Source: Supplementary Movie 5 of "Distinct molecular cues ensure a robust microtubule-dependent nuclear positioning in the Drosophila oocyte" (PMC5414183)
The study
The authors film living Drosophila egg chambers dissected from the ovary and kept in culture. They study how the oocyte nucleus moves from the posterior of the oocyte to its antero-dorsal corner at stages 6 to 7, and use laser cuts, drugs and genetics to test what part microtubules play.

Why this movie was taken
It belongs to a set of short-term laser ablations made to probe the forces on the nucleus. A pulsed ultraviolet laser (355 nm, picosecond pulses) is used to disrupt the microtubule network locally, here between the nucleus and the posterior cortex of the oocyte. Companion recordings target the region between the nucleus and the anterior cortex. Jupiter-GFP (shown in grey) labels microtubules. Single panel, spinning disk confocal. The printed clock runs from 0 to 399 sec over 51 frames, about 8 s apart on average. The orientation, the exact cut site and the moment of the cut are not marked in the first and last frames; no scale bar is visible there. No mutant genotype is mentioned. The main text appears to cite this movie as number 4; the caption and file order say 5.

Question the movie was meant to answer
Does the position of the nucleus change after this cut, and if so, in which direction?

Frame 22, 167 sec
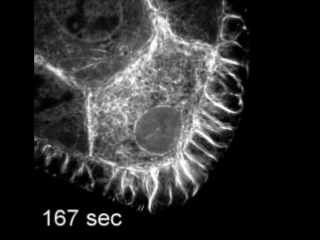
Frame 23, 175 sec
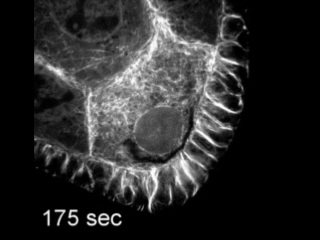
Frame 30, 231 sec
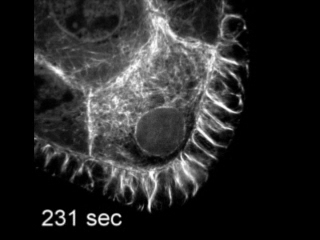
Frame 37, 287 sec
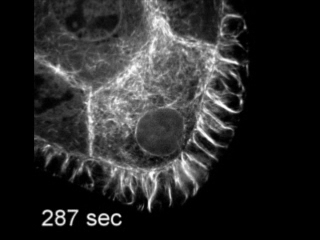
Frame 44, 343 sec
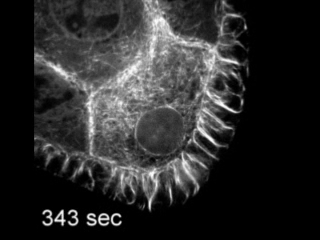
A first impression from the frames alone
The nucleus creeps into the cut zone for about a minute, then stops while the zone is still nearly empty. Seen: no recoil within 8 s of the cut. A gradual shift toward the posterior-lateral cortex follows, up to about three hundredths of the nuclear diameter by about 247 sec (notes), then a plateau while only a fifth to a third of the lost signal is back. Established: microtubules behind the nucleus are reported to push it. Inference: loss of posterior push explains the direction but not the early stop. A preloaded anterior mesh that relaxes as it extends, or a local ooplasm deformation into the damaged zone, would give saturating creep. The second would not need a directed push on the nucleus. The companion anterior cut, where the nucleus also stepped posteriorly (earlier summary), makes this alternative serious.

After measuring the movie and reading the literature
Nucleus relaxes into laser cut, then stops early
In one fly egg chamber, after a laser removed the microtubule signal behind the nucleus, the nucleus slid about 4% of its width toward the cut and became rounder over about a minute, then stopped while roughly three quarters of that signal was still missing, but the tissue on one flank moved outward too, so the cause is open.

The tests that would decide the cause (colcemid, bleach-only exposure, 3D tracking, repeats) are not in the files, and one check made here came out partly against my first reading. What follows is from one oocyte in one plane.

The nucleus sits against a dense posterior microtubule mesh, its facing side flat. A laser cut removes nearly all signal there between frames 22 and 23. The first reader saw a slow creep into the empty zone that stops early. Measurement confirms it. The outline shifts 1.95 px, 4% of the diameter, while area changes by 1.4%. There is no jump. The motion saturates with a time constant of 26-40 s depending on the sectors and frames fitted. Signal in the cut zone returns with a time constant of 127-225 s, and only 25-28% is back when the nucleus stops. Afterwards the nucleus drifts part of the way back, partly during an acquisition disturbance.

The reader missed a change of shape. The flat side moves out 2.8 px, the opposite rim and a corner draw in, and a D-shaped nucleus becomes nearly round. Rounding had begun slowly before the cut and is irregular after it. The well-resolved rim also translates 1.8 px, although the anterior rim alone cannot separate sliding from rounding.

The simplest reading is release of stored strain: the mesh pressed the nucleus, and once it was gone, nucleus and surroundings relaxed a bounded distance. The early stop is then expected. The reader's alternative, deformation of the cell around the damage, gained weight. On the right flank the cortex moves out 1.2-1.9 px together with the rim; on the bottom-right flank the rim advances and the cortex does not. So the nucleus moves relative to part of its surroundings only. In the single companion anterior cut, intranuclear texture stays within about 0.7 px, but rim measures there are inconsistent. I put relaxation at about 50% and deformation at 30%.

The paper reports the direction (14 of 14 posterior cuts; 3 of 12 anterior cuts), shows outlines from this movie, and shows indentations relaxing in other cells. A referee questioned such inferences given rapid regrowth. I found no time course there. What is added is the kinetics and the slide-plus-rounding split, a modest extension of a known effect.

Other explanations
1. Local deformation of ooplasm and tissue into or around the damaged zone, without directed force on the nucleus (about 30%, raised). For: right-flank cortex moves out 1.2-1.9 px with the rim; right epithelium slides; mesh above the nucleus moves 2.9 px and mid-ooplasm 2.1 px down. Against: the 60-80 deg cortex does not move out; the patch above the nucleus moved 1.9 px the same way before the cut; companion texture shows no such pull (n = 1). Not excluded.
2. Early stop because the first regrown microtubules already resist (about 12%). For: 20-28% is back when motion stops, and the nucleus later drifts part of the way back. Against: the return overlaps the frame 43-47 disturbance in part; fluorescence is not load.
3. Edge bias from bright-to-dark surroundings as sole cause (about 3%). Against: creep continues from frame 24 to 34 within the dark state; texture moves.
4. Drift, tilt or focus (about 5%). Against: area +1.4%, regions moving differently. One plane cannot exclude tilt.
Bleaching is a limit on all: the arc falls close to zero and nuclear signal falls from 91 to ~54, so the movie does not show how many microtubules were cut.

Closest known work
Nearest, opened: PMC5414183 (source; searched passages, Supp. Fig. 2, review file). Same: direction (14/14) and relaxation of indentations after ablation. Left as new: the time constant, the stop before refill, and the split into slide and rounding, in 1 movie. PMC10814754 (review; opened, searched passages only): says the nucleus is mainly pushed; no relaxation kinetics in the passage returned. Search results only, not opened: PMC5838244 and PMC10911390 (forces and drag in aster positioning, other systems), PMC4649616 (creep inside Xenopus oocyte nuclei). The 2012 Science pushing study cited by the source was not found in the searches and not opened.

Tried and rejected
Gradient rim tracing failed in frames 24-35; replaced by a bounded ridge tracer. A fixed-patch drift estimate overlapped the cut zone. Cumulative ooplasm tracking wanders by pixels before the cut, so it cannot settle co-movement. Whole-rim correlation is unreliable across the cut (r ~0.3-0.5). Pre-to-post radial matching of the cortex is also unreliable (r mostly 0.3-0.6) because its signal was removed; only comparisons with frames 24-25 are used. Withdrawn: my earlier statement that the adjacent epithelium does not move with the nucleus; a check contradicts it on the right flank. Withdrawn: a single refill tau of 225 s; it depends on fit form. Purely rounding rejected: resolved sectors fit translation with R2 0.85, although the anterior rim alone does not decide.

